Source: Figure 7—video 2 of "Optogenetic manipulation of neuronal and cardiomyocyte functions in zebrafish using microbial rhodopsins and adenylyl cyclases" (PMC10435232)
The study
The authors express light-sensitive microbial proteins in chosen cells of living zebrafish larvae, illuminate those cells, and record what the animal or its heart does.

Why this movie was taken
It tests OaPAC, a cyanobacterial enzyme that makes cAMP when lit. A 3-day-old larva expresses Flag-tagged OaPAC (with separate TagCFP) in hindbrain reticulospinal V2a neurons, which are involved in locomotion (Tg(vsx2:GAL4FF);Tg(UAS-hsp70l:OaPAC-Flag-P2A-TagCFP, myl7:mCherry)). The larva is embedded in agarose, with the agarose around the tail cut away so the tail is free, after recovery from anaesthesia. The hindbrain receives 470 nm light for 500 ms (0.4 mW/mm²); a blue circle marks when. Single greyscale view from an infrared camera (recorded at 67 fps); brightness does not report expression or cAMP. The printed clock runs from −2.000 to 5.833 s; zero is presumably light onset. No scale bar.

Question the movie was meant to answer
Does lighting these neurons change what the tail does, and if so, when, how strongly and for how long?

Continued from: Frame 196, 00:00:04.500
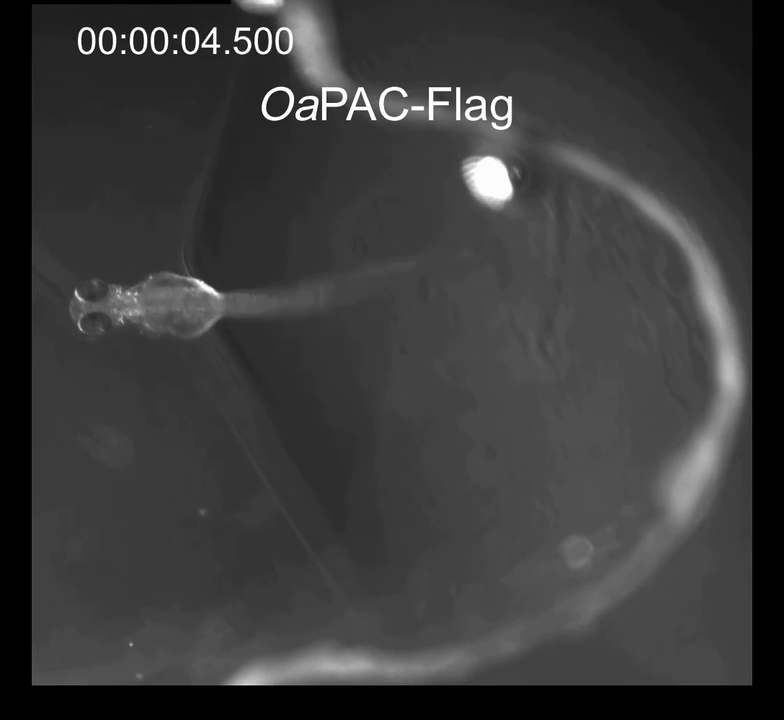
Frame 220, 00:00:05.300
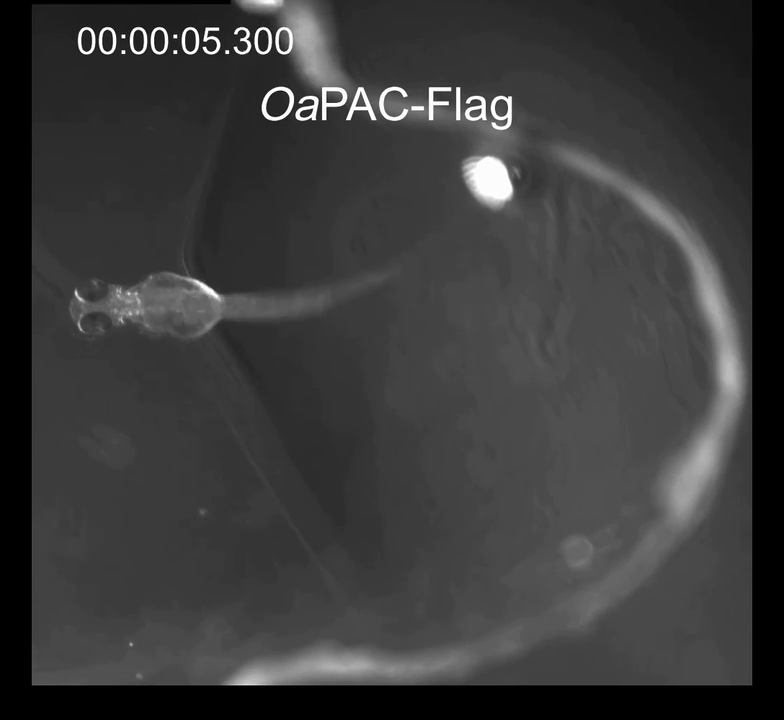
The larva keeps swimming through these 0.8 s, so the nearly straight posture at 4.500 s was a passing beat phase and not the bout waning. Every sampled posture is bent or blurred, and the side changes: by 4.766 s the rostral trunk leans one way while the tip curves to the other, and by 5.166 s both have reversed. These opposed postures show both sides taking their turn, as expected from crossed inhibition in the cord. Brief pauses could fall between samples.

Most sampled bends are gentler than the S at 4.466 s, but a strong one interrupts them: at 5.066 s the rostral trunk tilts well to one side, and by 5.100 s it is back near the midline while the tip stands almost perpendicular on that side. That sequence, trunk first and tip after, fits a large bend passing tailward, although more than one beat may lie between the frames. Muscle drive is therefore fluctuating between beats and is not steadily declining.

Movement now spans about 1.4 s, nearly three times the light pulse. Slowly cleared cAMP could be keeping V2a neurons excitable and prolonging descending drive. However, 3-day larvae can make swimming episodes lasting seconds (PMC7029186), and a held head, which removes normal self-motion feedback, may also lengthen bouts. Persistence therefore fits OaPAC without proving it.

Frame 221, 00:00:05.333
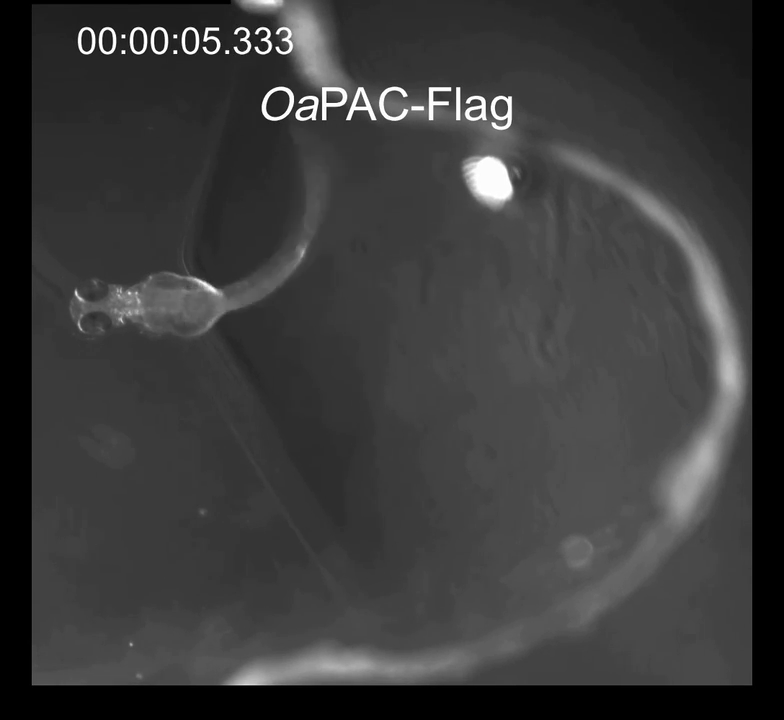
The larva throws its tail into one of the strongest bends of this bout, so muscle drive has not run down after about 1.4 s of movement. Within 33 ms the tail goes from a nearly straight trunk with a slightly curved tip to a deep C on that same side, starting just behind the yolk and carrying the distal tail roughly perpendicular to the body. It is the second large bend in about 0.25 s, after the one at 5.066-5.100 s.

Unlike the S at 4.466 s, almost the whole free tail now curves one way. Muscle blocks along that side are probably contracting nearly together while crossed inhibition quiets the other side, although water drag and momentum also shape the curve. In other work, such large one-sided bends occur in turns and struggling, and brainstem neurons that bias turning enlarge mainly the first tail beat of a bout (PMC3752323), so a C this late is less like an ordinary turn. The bout may be mixing large one-sided bends with swimming beats, but one posture cannot decide. Whether lit OaPAC supplies the drive remains open.

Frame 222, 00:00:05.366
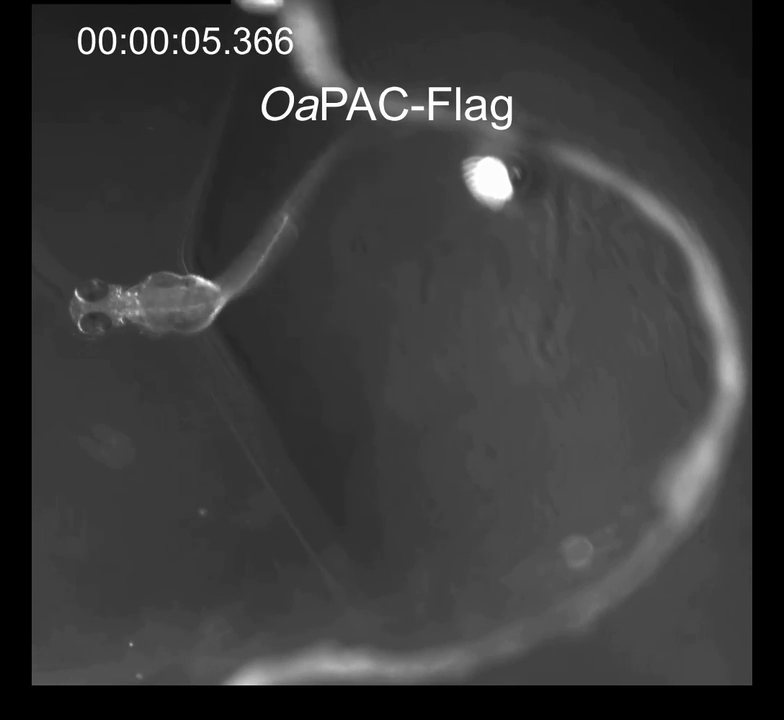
The larva pulls its trunk still harder to the same side, while the deep C has opened out along the rest of the tail within 33 ms. The bend is now concentrated just behind the yolk, where the trunk's tilt has grown from about 25-30 to 45-50 degrees, the steepest of the bout so far; the mid-tail is nearly straight and the blurred distal end curves slightly the opposite way.

Rostral muscle blocks on that side are therefore probably still contracting, or doing so again, while more caudal blocks have relaxed or their opposite partners have taken over. If the two frames show one bend, it has moved toward the head, the reverse of a swimming wave; headward bending is known from struggling. Equally, with the interval about one beat long, the tail may have swung away and back unseen, and this may be the rostral start of a new, larger beat. Water drag on a trunk swinging fast to one side would make the tip trail with the opposite curve in either case, and the agarose-held body concentrates bending at this junction. A turn or struggle thus stays open.

The bout has now lasted about 1.4 s or more without clear weakening; its trigger remains unproven.

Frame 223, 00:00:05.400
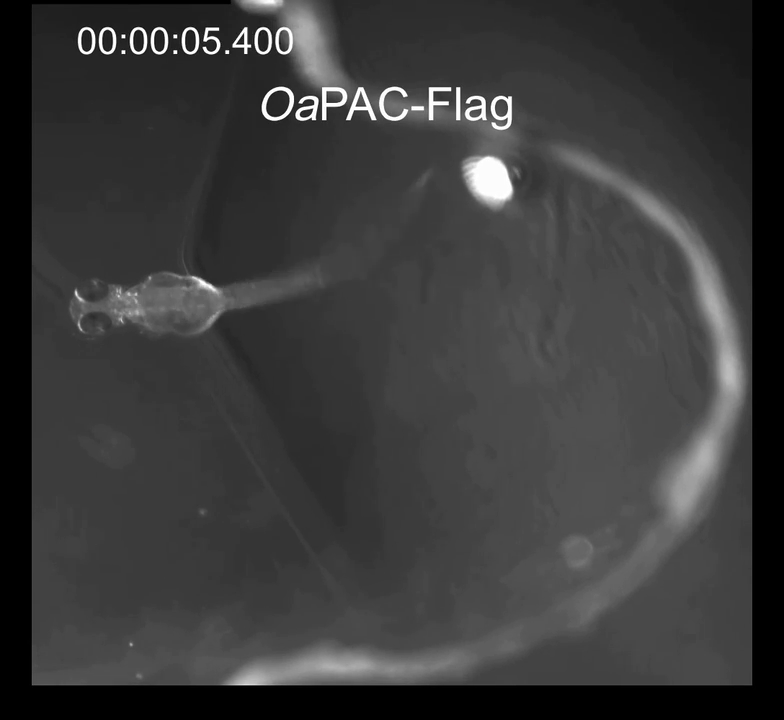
The larva is still swimming, and the bend that was concentrated just behind the yolk is now strongest in the caudal tail. Within 34 ms the rostral trunk has swung most of the way back, though it still leans roughly 15 degrees to that side, while the distal tail still sweeps further to the same side, with a faint tip and a heavily blurred mid-tail that show it is moving fast.

Rostral muscle blocks on that side have therefore probably relaxed as their opposite partners begin to take over, while caudal blocks are later in the sequence, as expected when spinal circuits delay motor neuron firing from segment to segment. This step fits a head-to-tail wave. Even so, the tail has now stayed on one side in three successive samples, so a held or repeated one-sided bend, as in a turn or struggle, is not excluded. Passive lag of the flexible tail in water would add to the effect, and with sampling near the beat period, this bend may belong to a later beat.

After roughly 1.5 s the spinal rhythm still shows no clear decline, but this posture does not reveal what sustains it.

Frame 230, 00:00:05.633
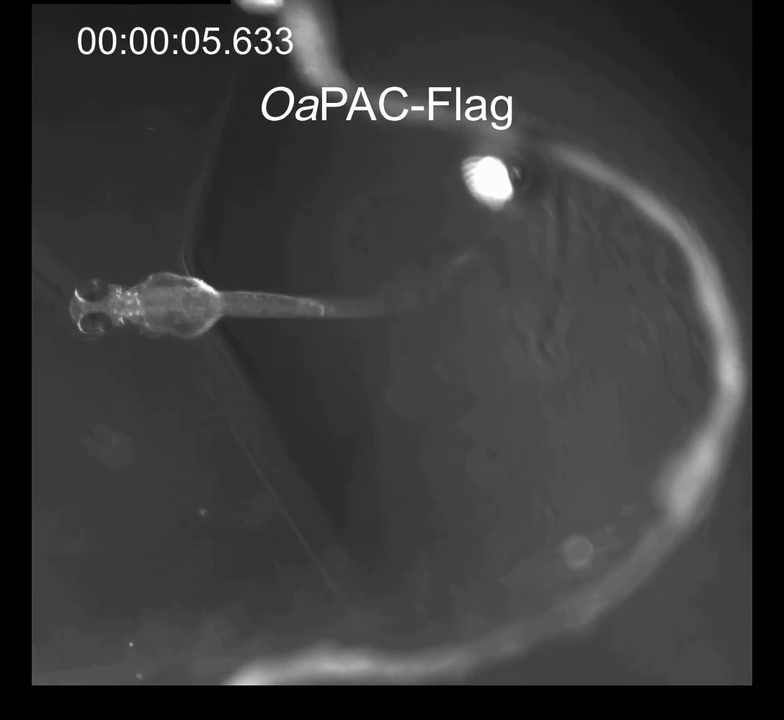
The larva is still swimming, but its beats now look gentler, especially near the yolk. From 5.400 to 5.466 s the rostral trunk still leans about 10-15 degrees to the side of the deep bend, while the tip swings across to the other side. From 5.533 s the trunk stays closer to the body axis, and most of the remaining movement is in the blurred caudal tail. At 5.566 s and 5.633 s the trunk and tip still take opposite sides, and the two postures are opposed to each other, so left-right alternation and the head-to-tail lag persist.

Rostral muscle blocks are probably being recruited less strongly than in the deep bends just before. The bends are now about as large as those through much of the middle of the bout, so this may be a return to ordinary forward swimming after a burst of strong bends and not yet the bout waning. Movement has lasted at least 1.7 s. Falling cAMP could lower V2a excitability, but a spontaneous bout would also run down.

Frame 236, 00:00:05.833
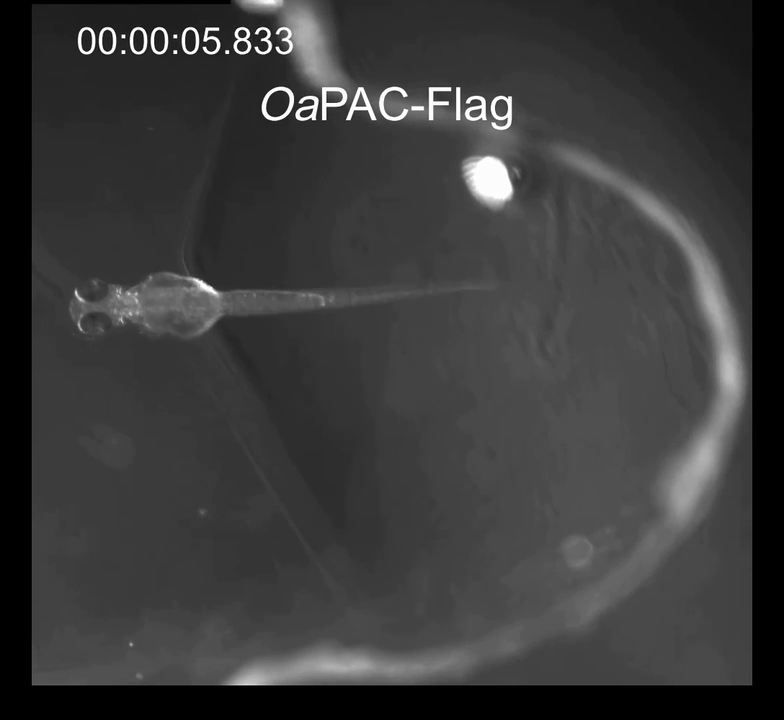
The larva has stopped swimming, or at least paused: the bout has waned. The caudal tail still beats through 5.700 s, makes a shallower S at 5.733 s, is nearly straight but slightly blurred at 5.766 s, and is sharp and almost unchanged in near-straight posture from 5.800 to 5.833 s. The beats fade over about 100 ms, so the spinal rhythm probably lost drive over its last cycles, leaving muscle tone and water drag to settle the tail. Two still frames cannot exclude a restart.

In this trial, then, strong alternating swimming began 3.90-3.93 s after light onset and lasted about 1.9 s. The long delay and persistence fit cAMP slowly raising V2a excitability, and the stop could reflect its clearance, falling drive or the spinal circuits' own termination. In a companion study from similar preparations, 470 nm light for 100 ms moved siblings without the optogenetic tool in only about 9% of trials (PMC10435233), which makes the larva's own photoreceptors a less likely cause, although that pulse was shorter. Without repeated trials and siblings lit exactly as here, a spontaneous bout or photoreceptor response remains possible.

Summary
Hindbrain V2a neurons are known to excite spinal circuits, which contract left and right trunk muscle alternately and send bends tailward. OaPAC should couple light to this drive indirectly: the enzyme makes cAMP, which must act on channels or kinases before the neurons fire more. Neither cAMP nor firing is visible here; the tail is the readout.

The larva rested through the baseline (-2.000 to 0 s), the 500 ms pulse, and 3.4 s afterwards; its tail was still straight and motionless at 3.900 s. By 3.933 s the trunk was arching fast behind the yolk. A bout of alternating bends followed, with the tip often lagging or opposing the rostral trunk, as expected of a head-to-tail wave. Strong bends appeared early (4.000 s, trunk tilted nearly 30 degrees), midway (the S at 4.466 s, and again at 5.066-5.100 s) and late (the C at 5.333 s, then the steepest trunk tilt, 45-50 degrees, at 5.366 s). From about 5.533 s rostral bending fell back to mid-bout size, the last beats faded within about 100 ms, and by 5.800 s the tail was practically still, after about 1.9 s of movement. It stayed still to the end of the recording at 6.000 s.

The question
Partly answered. The tail changed from rest to strong swimming after the light, 3.90-3.93 s from onset, and moved for about 1.9 s. The frames at -2.000 and 0.266 s show rest before and during light, 3.900 and 3.933 s bracket the onset, 4.466, 5.333 and 5.366 s show the strength, and 5.833 s the stop. No frame before 3.933 s shows movement, so only a flick completed between frames 33 ms apart could have been missed. Beat frequency is not resolved, because larvae this age beat at 20-40 Hz (PMC7029186) and the frames come at 30 per second.

Whether the light caused it is not settled by one trial. The delay fits slow signalling. In this paper's other movies, a larva carrying bPAC, another light-activated cAMP enzyme, in the same neurons first moved at 2.5 s after a pulse of the same length, and one with the light-activated guanylyl cyclase BeGC1 at 1.8 s, both after light-off, whereas one with a channelrhodopsin moved by 0.07 s. In a companion study, siblings without the tool moved in about 9% of trials with 470 nm light, but for only 100 ms (PMC10435233). These make a light effect through OaPAC more likely, but a spontaneous bout remains possible here; OaPAC repeats, and siblings lit for 500 ms, are needed.

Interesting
1. Swimming began abruptly and strongly, going from a motionless tail to a full bend within 33 ms. Slowly rising excitability may cross a threshold that releases a whole bout. I am sure of the abruptness, unsure of the cause. Varying light dose while imaging calcium and a cAMP sensor in V2a neurons would show whether latency shortens while bout strength stays constant.

2. The bout mixes wave-like S postures with a deep one-sided C at 5.333 s; 33 ms later the distal tail had opened while the trunk tilted further to the same side. If that was one bend it moved toward the head, as in struggling; equally, a new beat may have begun unseen. Unequal left-right V2a drive could add one-sided bends, although in other work turning bias acts mainly on the first tail beat (PMC3752323). My confidence is low. Faster video with tail tracking, and lighting one hindbrain side, would test this.

3. From 5.833 s to the end the still tail tilts about 3 degrees toward the side of the C, whereas it lay straighter before. Residual one-sided muscle tone is possible, as is passive settling; the offset is steady but its meaning is uncertain. Longer recording with bilateral motor nerve recordings would separate them.

